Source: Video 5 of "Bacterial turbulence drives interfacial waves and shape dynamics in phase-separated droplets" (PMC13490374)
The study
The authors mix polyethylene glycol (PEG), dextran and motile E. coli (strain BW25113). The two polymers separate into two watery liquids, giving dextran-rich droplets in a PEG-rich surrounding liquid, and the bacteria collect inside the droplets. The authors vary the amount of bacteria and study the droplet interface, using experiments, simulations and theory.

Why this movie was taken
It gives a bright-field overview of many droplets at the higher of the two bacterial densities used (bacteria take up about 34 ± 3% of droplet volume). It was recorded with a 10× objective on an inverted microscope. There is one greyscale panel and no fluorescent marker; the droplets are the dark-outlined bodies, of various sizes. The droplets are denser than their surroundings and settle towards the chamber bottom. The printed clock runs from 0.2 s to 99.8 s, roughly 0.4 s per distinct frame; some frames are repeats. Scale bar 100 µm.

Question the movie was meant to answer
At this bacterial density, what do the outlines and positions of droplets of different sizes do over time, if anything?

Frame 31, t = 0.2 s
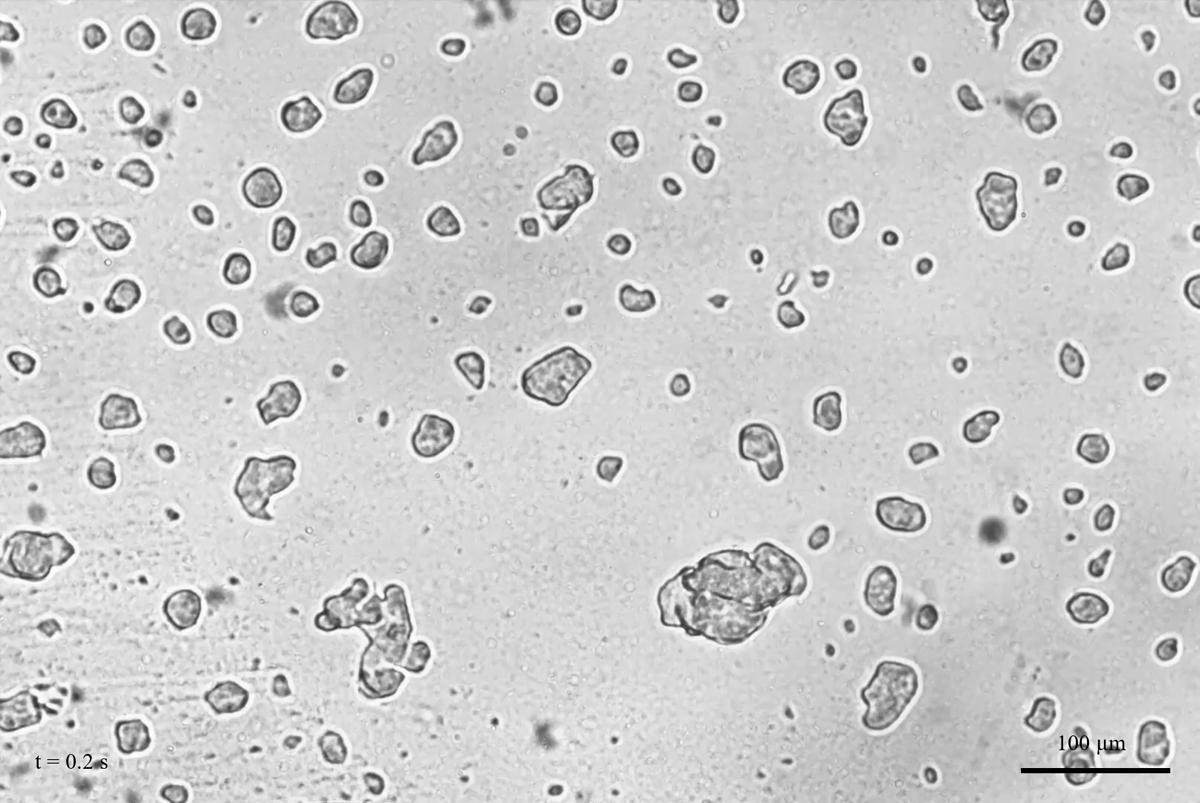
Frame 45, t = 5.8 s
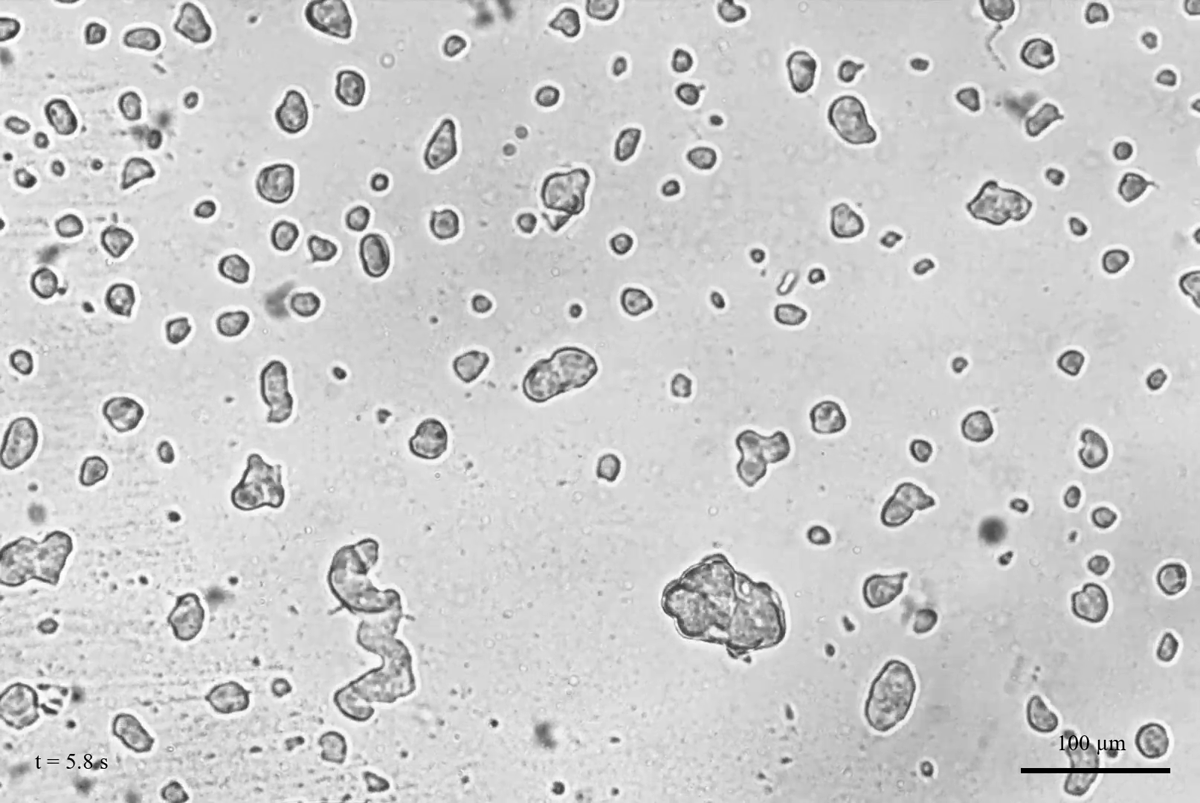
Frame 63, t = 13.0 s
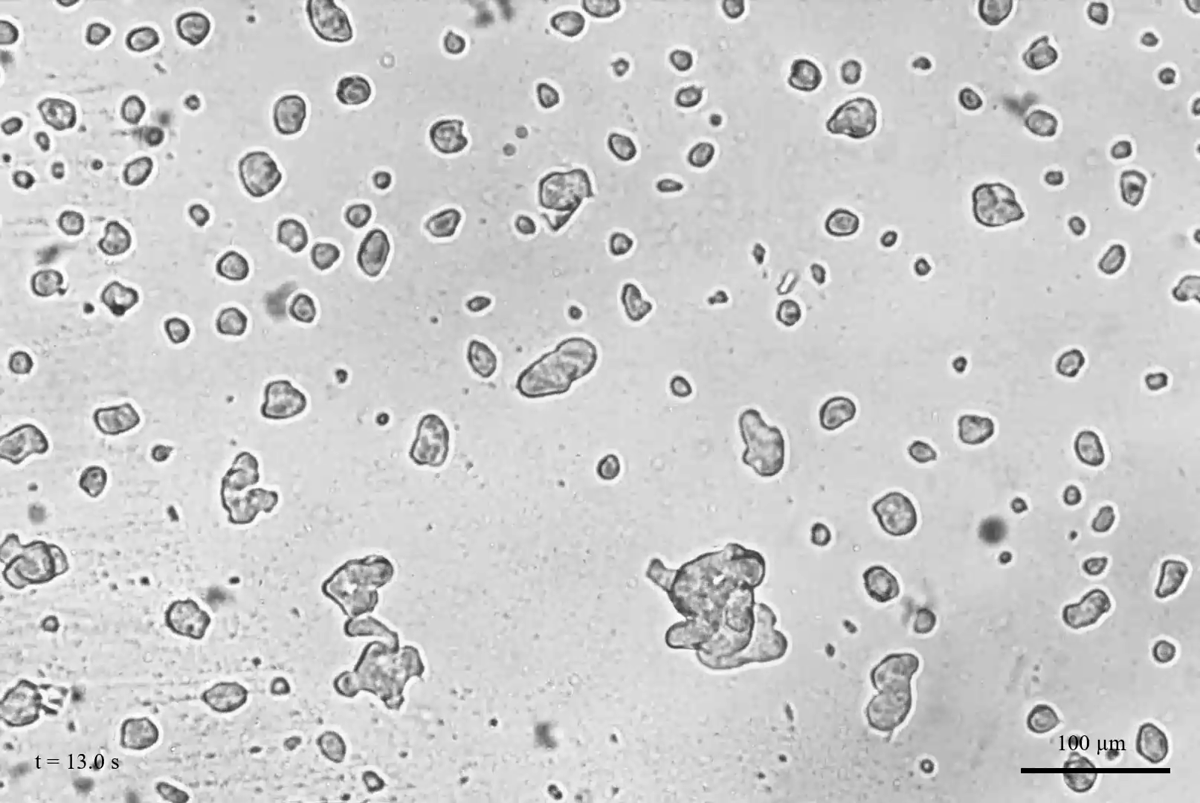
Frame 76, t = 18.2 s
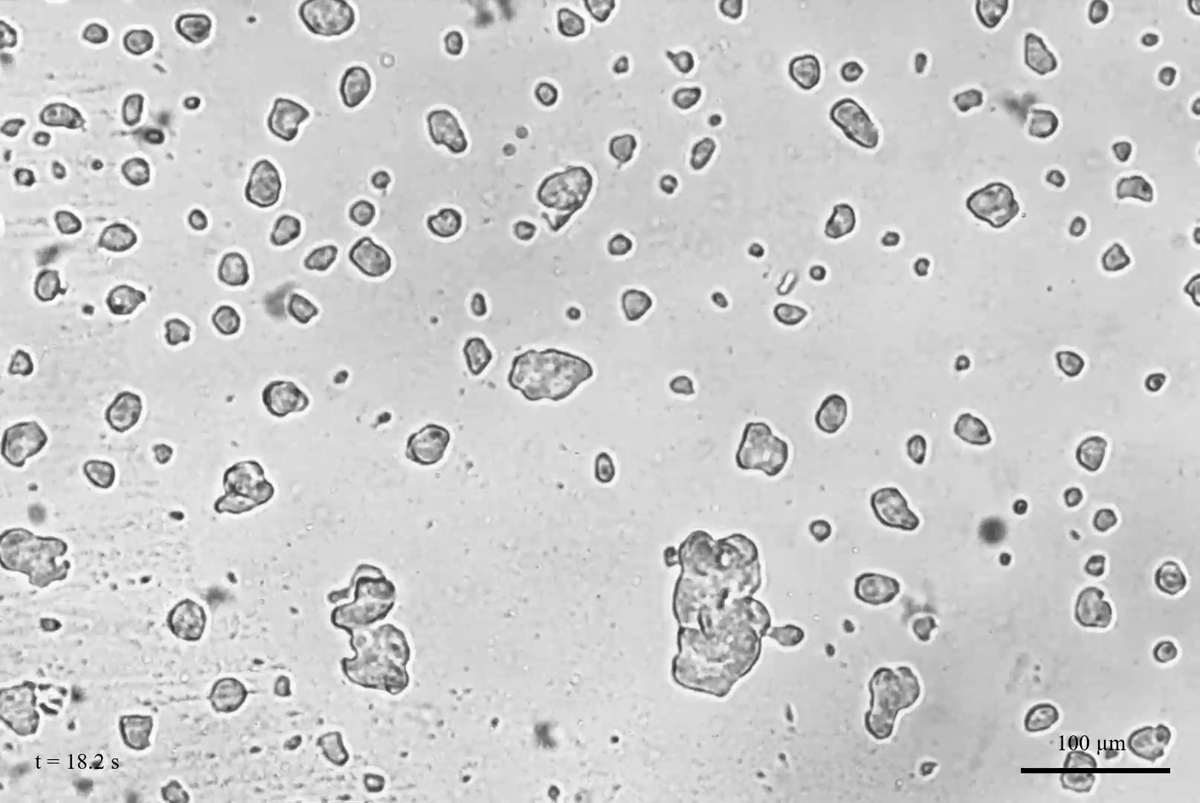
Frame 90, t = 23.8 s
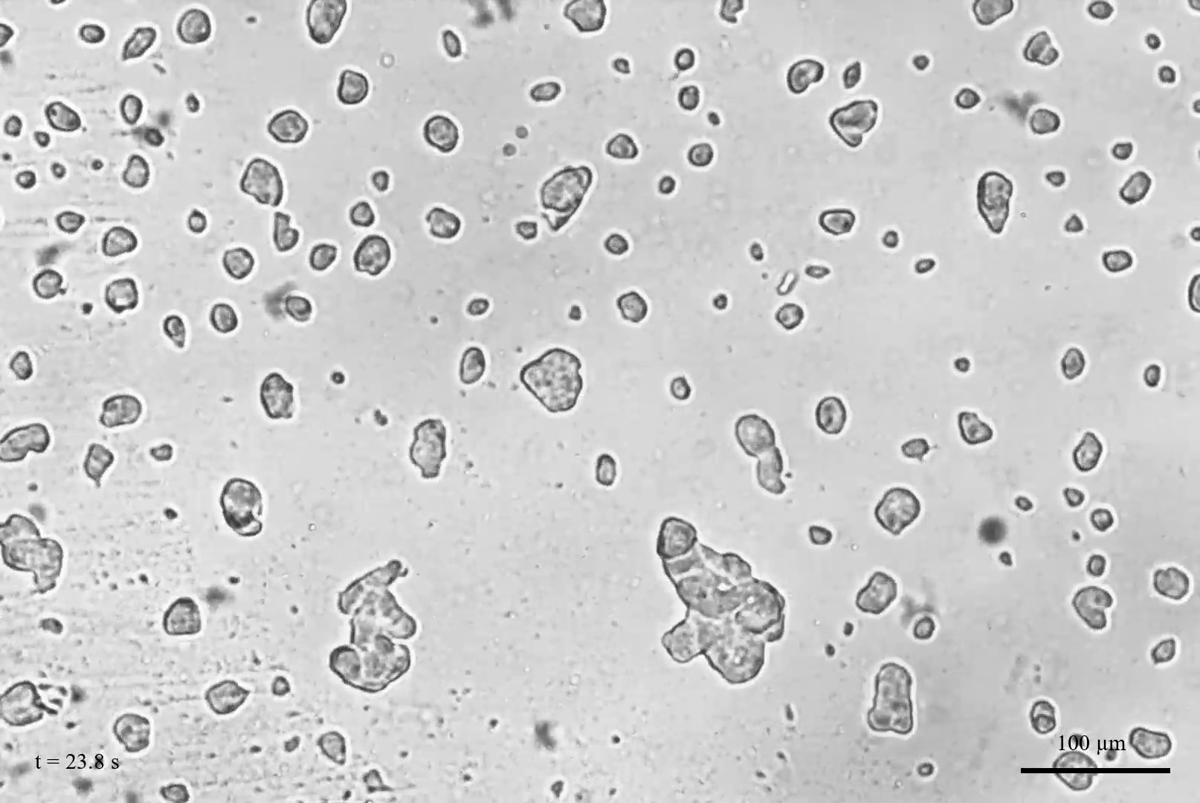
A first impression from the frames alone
Bright pockets inside the largest body may be PEG-rich liquid swallowed by active folding. Seen: small, sharply bright spots appear inside the largest body on and off from the first seconds. Two are clear at 70.6 s and several at about 92-100 s. They are not obvious in small droplets, which hardly fold. Spots also show by about 77 s, just after a deep cleft closes. Inference: bacteria pushing lobes together close a PEG-filled cleft into an inclusion, making a transient double emulsion with no surfactant or mixing step. This would let a bacterial droplet take in outside liquid, and it should have a size threshold because only bodies large enough to fold back on themselves could do it. Alternatives: gaps seen through stacked lobes, lensing by a curved upper surface, or cell-poor dextran-rich regions.

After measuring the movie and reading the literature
Bacteria droplets may trap pockets of outside liquid
In one bright-field movie, the largest folding, bacteria-filled droplet carries small bright pockets, a few of them for 8 to 23 seconds, but the movie cannot show whether they are sealed pockets of outside liquid, open channels or an optical effect.

What could not be tested comes first. Showing that a spot is a swallowed pocket needs a PEG or dextran label, optical sections showing closure on all sides, and a blind comparison of spot births with cleft closings. This single-plane, unlabelled movie allows neither of the first two, and the third was only sampled by eye.

Droplets packed with swimming E. coli do not stay round at this density; the largest bodies stretch and fold continually. The first reader saw bright spots in the biggest one and suggested that folding swallows outside liquid.

The spots are real. Frames 31-280 are all distinct. A strict detector finds 3.1 spots per frame in the largest body and 1.1 in the lower-left assembly, or 0.43 and 0.37 per 1,000 interior pixels, against 0.10-0.17 in smaller size classes. That contrast rests on two large assemblies and shows no steady trend among smaller ones.

Most spots are brief: 249 of 290 tracks in the largest body last under 5 frames. But 6 of 290 last at least 20 frames, the longest 58 (23 s), while shuffled frames never exceeded 18. Against generality, the lower-left assembly, which also folds, has 0 of 143 tracks that long, and a nearly fixed spot in a small object reaches 17 frames. The long-lived result therefore belongs to one body. One followed spot was about 3-8 µm across and varied in aspect ratio from 1 to 4, which speaks against a rigid particle.

The link to folding is partial. Of the 6 longest tracks I examined 4 births: 2 begin at a slit between folds or at the edge (frames 53 and 258), 1 has no seen birth (133), and 1 may continue an older spot (183). A separate cleft closes at 219-226 and leaves a bright slit.

Composition and closure remain open. Brightness is no guide, because small droplets also have bright centres. Surface tension should quickly round a pocket this small (inference), yet the followed spot was often elongated, which fits slits or channels at least as well.

The nearest opened paper is the source itself. It marks a hole in a labelled high-density droplet in Movie 7 and does not discuss the Movie 5 spots in the parts read. The one cross-section viewed, Fig. S31, shows no evident void, in a smaller droplet. Dilute inner pockets are known in other condensates, formed chemically (openings only).

I put trapped PEG-rich liquid of some geometry at 60% and sealed pockets at 30%. The authors' dextran-labelled stacks of large droplets, searched slice by slice for closed dark voids, could settle it.

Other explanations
1. Open gaps, channels, holes or pits seen through stacked lobes, about 30%. For: lobes overlap, Movie 7's hole is of this kind, spots are often elongated. Against: some spots stay compact and move for 12-18 s; Movie 7's hole is seen at one displayed time (231.2 s) and not in the neighbouring time points shown. This would still be PEG-rich liquid, but not swallowed.
2. Lensing by curved surfaces or overlaps, about 20-25%. For: small droplets often have bright centres, grey values are near saturation, brightness is not composition; likely for many of the 249 short tracks. Against: small sharp cores with dark rims carried over many frames.
3. Bacteria-poor dextran patches, about 10%. For: bacteria are unevenly placed in Fig. S2. Against: sharp dark rim; collective flow should mix such patches (inference).
4. Refractile debris, about 5-10%. For: long life; a bright rod-shaped static object lies outside at about (787,345). Against: aspect ratio 1.0-4.1 and area 15-96 px, though tumbling could give part of this.
5. Noise, compression or repeated frames: rejected for the six longest tracks.

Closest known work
PMC13490374 (source, opened): nearest. Same system and movie; reports a hole in Movie 7. Left as new: small pockets inside the largest body in Movie 5 that persist for seconds, possibly sealed.
PMC11066042 (opened, passages read): simulated passive droplet in an active bath. Same: passive drop in active turbulence. Different: placed there, not captured; not bacteria in PEG-dextran.
PMC10275875 (abstract opening only, not opened): dilute vacuoles grow and burst in DNA droplets under enzyme cutting. Same: dilute inner pockets that open at the surface. Different: chemical origin, not folding.
PMC9908939 (abstract opening only): condensates with polymer-poor compartments from arrested phase separation. Different: composition change, no mechanical activity.
PMC6662671 (abstract opening only): air entrapped by a deforming free surface; a passive-flow analogue.
Work on active PEG-dextran interfaces with microtubules is recalled, was not returned by my searches, and is untested.

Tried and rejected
A first threshold detector was too permissive and was replaced. Nearest-blob tracking can always find something in texture, so an independent linker and a shuffled-frame control were used. The frame-183 birth looked convincing, but an earlier spot ends at about the same place at 177-178, so it is not counted. A general claim about large bodies was dropped: the second assembly has 0 of 143 tracks of at least 20 frames. A size threshold was dropped: only two large assemblies. Repeated frames excluded for frames 31-280; rigid debris unlikely.

